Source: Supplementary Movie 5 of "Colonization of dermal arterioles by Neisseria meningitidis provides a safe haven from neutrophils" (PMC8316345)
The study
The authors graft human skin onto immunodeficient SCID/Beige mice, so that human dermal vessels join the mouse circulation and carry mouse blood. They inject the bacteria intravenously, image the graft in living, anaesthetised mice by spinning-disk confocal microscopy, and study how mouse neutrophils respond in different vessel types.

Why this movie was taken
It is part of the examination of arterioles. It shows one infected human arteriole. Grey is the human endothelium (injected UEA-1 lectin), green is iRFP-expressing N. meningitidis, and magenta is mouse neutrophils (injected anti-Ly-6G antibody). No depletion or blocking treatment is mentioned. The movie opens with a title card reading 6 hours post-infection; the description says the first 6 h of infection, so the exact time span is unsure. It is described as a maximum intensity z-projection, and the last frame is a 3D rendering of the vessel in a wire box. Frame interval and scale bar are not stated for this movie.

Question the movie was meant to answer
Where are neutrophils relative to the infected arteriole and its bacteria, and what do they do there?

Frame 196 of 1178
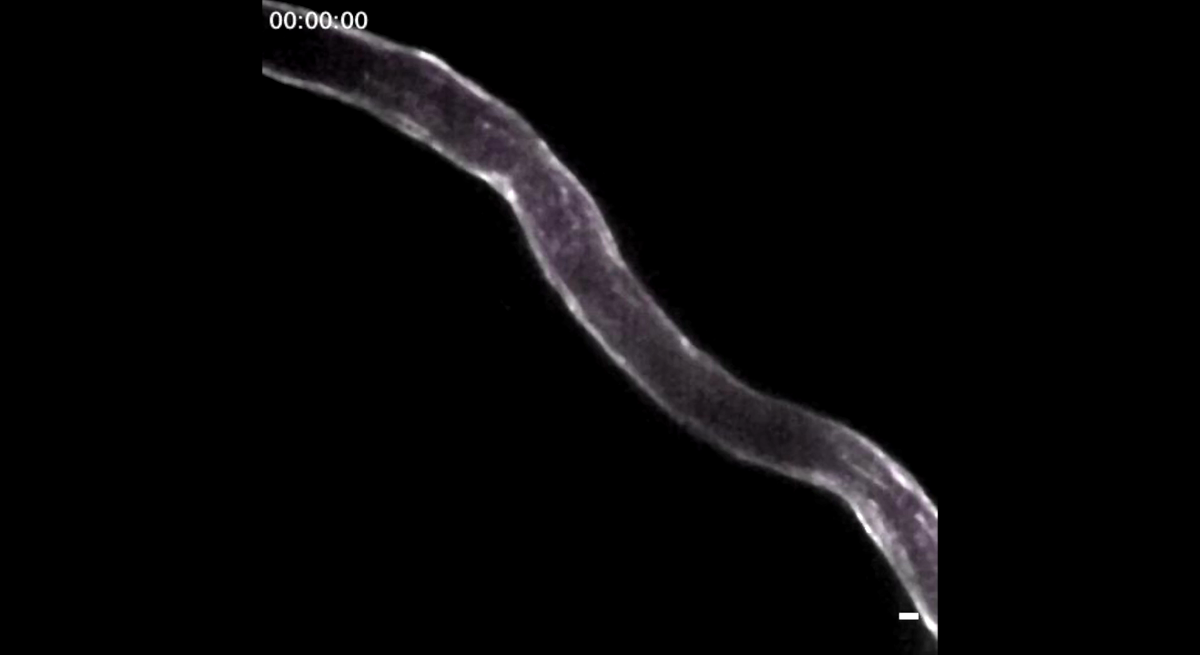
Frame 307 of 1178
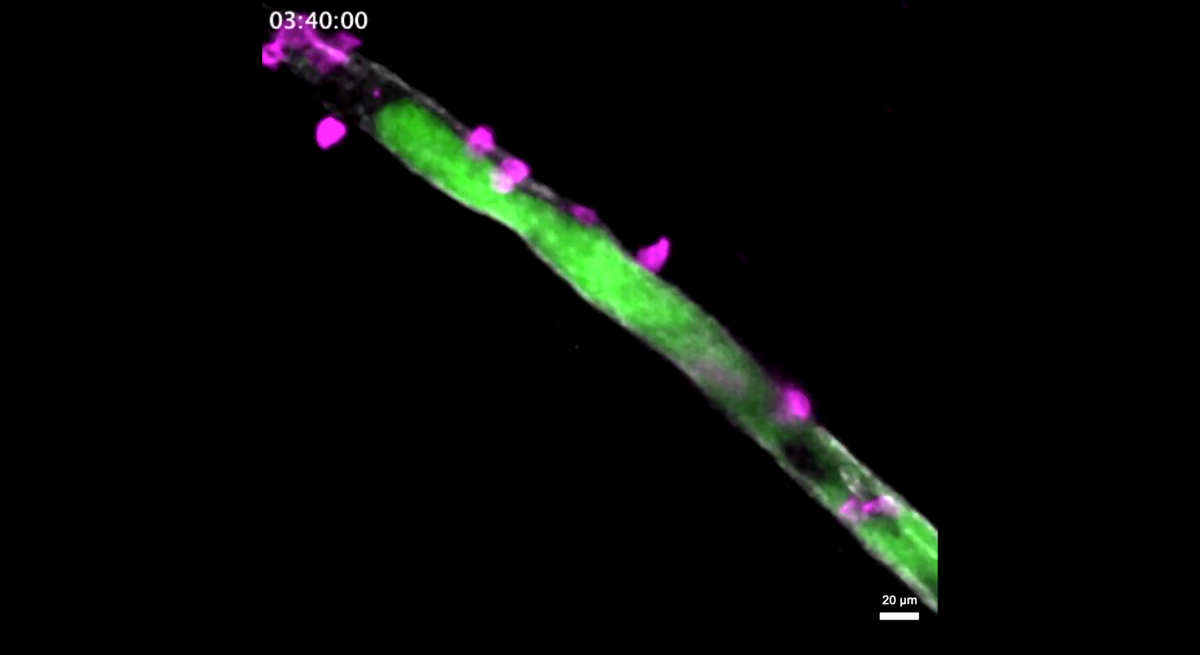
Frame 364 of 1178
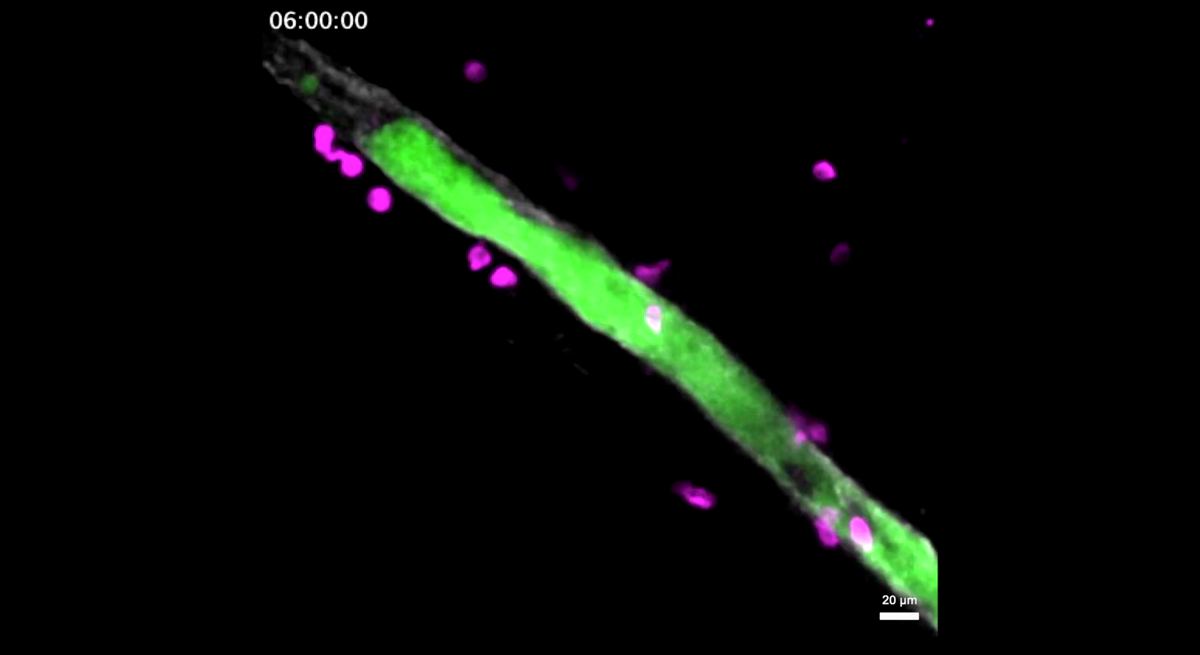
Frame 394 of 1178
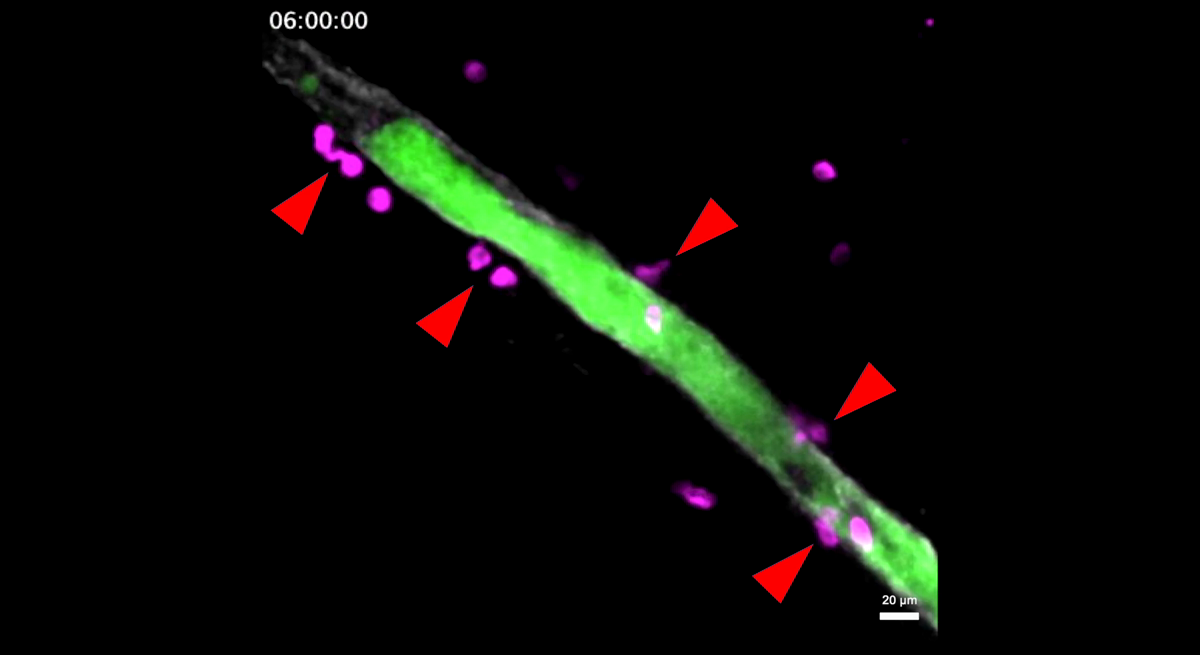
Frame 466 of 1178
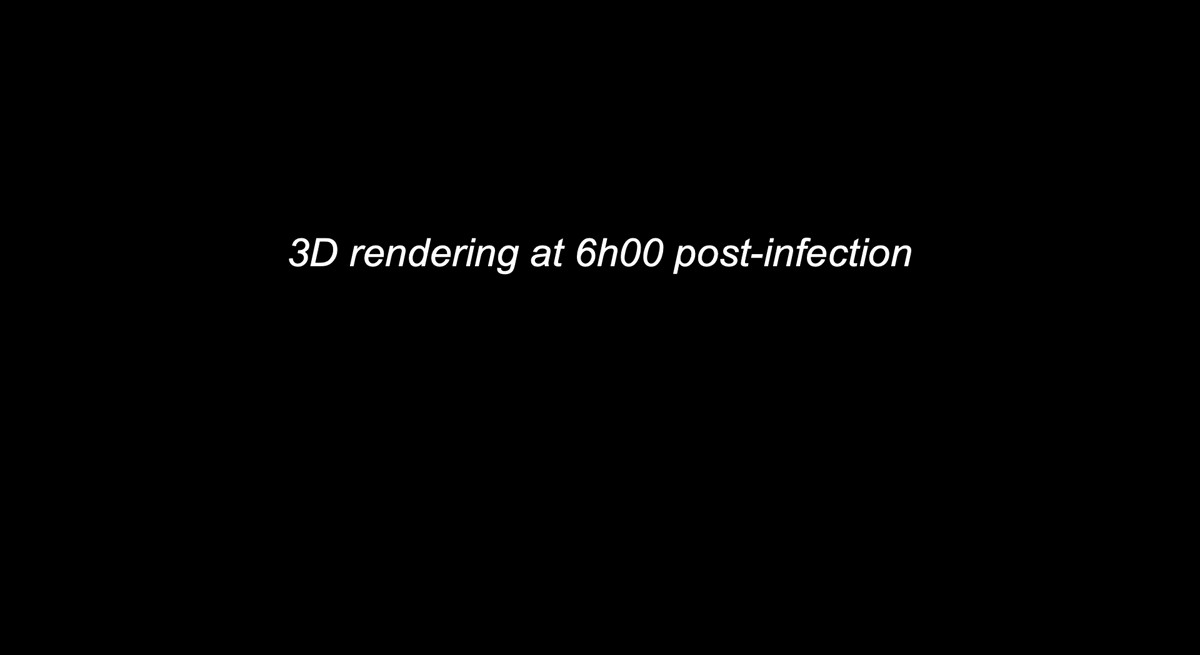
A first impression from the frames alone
The arteriole loses its S-bends and narrows as bacteria fill it. At 2:20 the UEA-1 wall still follows an S-shaped course. By 3:40 the vessel is nearly straight and, by the earlier notes, has narrowed from about 40 to 34 µm; it stays straight to 6:00. The background does not mention this. Pressurised vessels under axial tension can bow or buckle, and they straighten when pressure falls. The shape change may therefore record pressure or flow failing as the lumen plugs. Active constriction, tissue swelling or a shift of the graft under the objective are alternatives.

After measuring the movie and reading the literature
One infected arteriole straightens, then narrows
In one filmed human skin arteriole colonised by meningococci, the S-shape faded gradually from before the vessel was visibly full, and the vessel then narrowed by about a tenth, mostly within one 20-minute interval; the cause (falling pressure, constriction or tissue and focus movement) was not tested.

The cause of this change could not be tested: the movie has no flow, pressure or muscle readout, no distant landmarks, and no uninfected six-hour control. What follows describes one arteriole.

The vessel lies in a human skin graft and fills with N. meningitidis over six hours. The first reader said it lost its S-bends and narrowed between 2:20 and 3:40 as bacteria filled it. The change is there, but the timing differs. Bend amplitude was 28-35 µm for 100 minutes, 20 µm by 2:20, 18 µm by 3:20 and 9 µm at 3:40, then 10-12 µm. More than half the loss preceded 2:20, when bacteria covered about a tenth of the outline. Plugging therefore cannot explain it all. The baseline also rose 6 µm in the first 20 minutes.

Width held near 41 µm to 1:40, reached 38 µm at 3:20 and 34 µm at 3:40. All five segments narrowed in that interval. The first tracer agrees but places an additional 2.5 µm fall at 2:40-3:00. An unlabelled channel beside the bacteria shrank from 14-22 to 7-10 µm without closing fully; about 4 µm matches narrowing and the rest is brighter or wider bacterial signal. That signal dipped at 3:20 and rebounded at 3:40, so a depth or brightness change may contribute.

Nearby specks drifted about 19 µm during the slow phase. Only one could be measured across the late interval. It barely moved, while a crest and a trough of the wall shifted 10 and 6 µm in opposite directions relative to it. Rigid drift is excluded; graft deformation is not. A second speck came 9 µm closer to the wall between 3:00 and 4:00.

I infer tissue movement or relaxation for most of the slow phase. For the late change, deflation as flow fails, active constriction, and tissue or focus change are nearly equal candidates.

It repeats in none of one comparable movie: the Movie 1 vessel keeps its sharp bend while filling, though it is wider and its type is unstated.

The source paper, the only one I opened, says that colonisation stops flow. The passages and Figures 1, 4 and 6 that I read report no shape or calibre change. A supplementary time sequence of another arteriole could not be displayed, so a possible second case is unchecked. Buckling and pressure-dependent calibre are established ideas, seen here only as abstracts. This is a modest single-vessel lead.

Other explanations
1. Active constriction (about 30% for the late change). For: rapid, sustained narrowing in all segments. Against: need not straighten bends; muscle tone not imaged. Not excluded.
2. Graft deformation, swelling, tilt or depth shift (about 60% for the slow phase, 30% for the late change). For: early onset, speck drift, upper left wall fading at 80-140 min, brightness dip and rebound at 180-220 min, second speck's distance change, residual out-of-plane bowing by eye in the 6 h rendering. Against: the one measured speck was nearly still at 200-220; pure rotation would not narrow a round tube.
3. Rigid drift alone: rejected, opposite crest and trough motion.
4. Segmentation artefact (about 5%): two tracers agree on a late narrowing, glow biases the other way; they disagree about an earlier fall, and neutrophils touch late outlines.
5. Bacterial traction or wall stiffening: no evidence either way.

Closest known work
Nearest paper opened: PMC8316345, the source (passages and Figs 1, 4, 6). Same: this experiment, and the statement that colonisation stops flow. Left as new: the time course of bend and width in one arteriole.
Not opened, search abstracts only: PMC3554624 (same graft model, bacterial adhesion and vascular damage), PMC12711198 (in vitro vessel model of meningococcal damage), PMC8414815 (artery buckling as the origin of tortuosity, theory), PMC8339585 (myogenic tone, pressure-dependent calibre), PMC2858664 (imaged artery occlusion after photodynamic therapy). What their full texts and figures say about shape change is unknown to me. Seven searches were made, so absence from print is weakly tested.

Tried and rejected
- Rigid stage drift as the whole cause: rejected.
- Straightening as a result of the vessel being full: not supported in time; more than half was lost by 2:20 at about 10% green cover.
- First tracer caught a neutrophil and lost faint walls at 80-120 min; path tracer used instead. Its width series is still reported.
- Bottom-wall tortuosity after 220 min: unreliable beside neutrophils.
- Movie 1 column profiles caught other objects and were discarded; its outline fails at frames 562 and 592, so only the persistent bend is used.
- Literature searches for shape change in infected arterioles: no match.

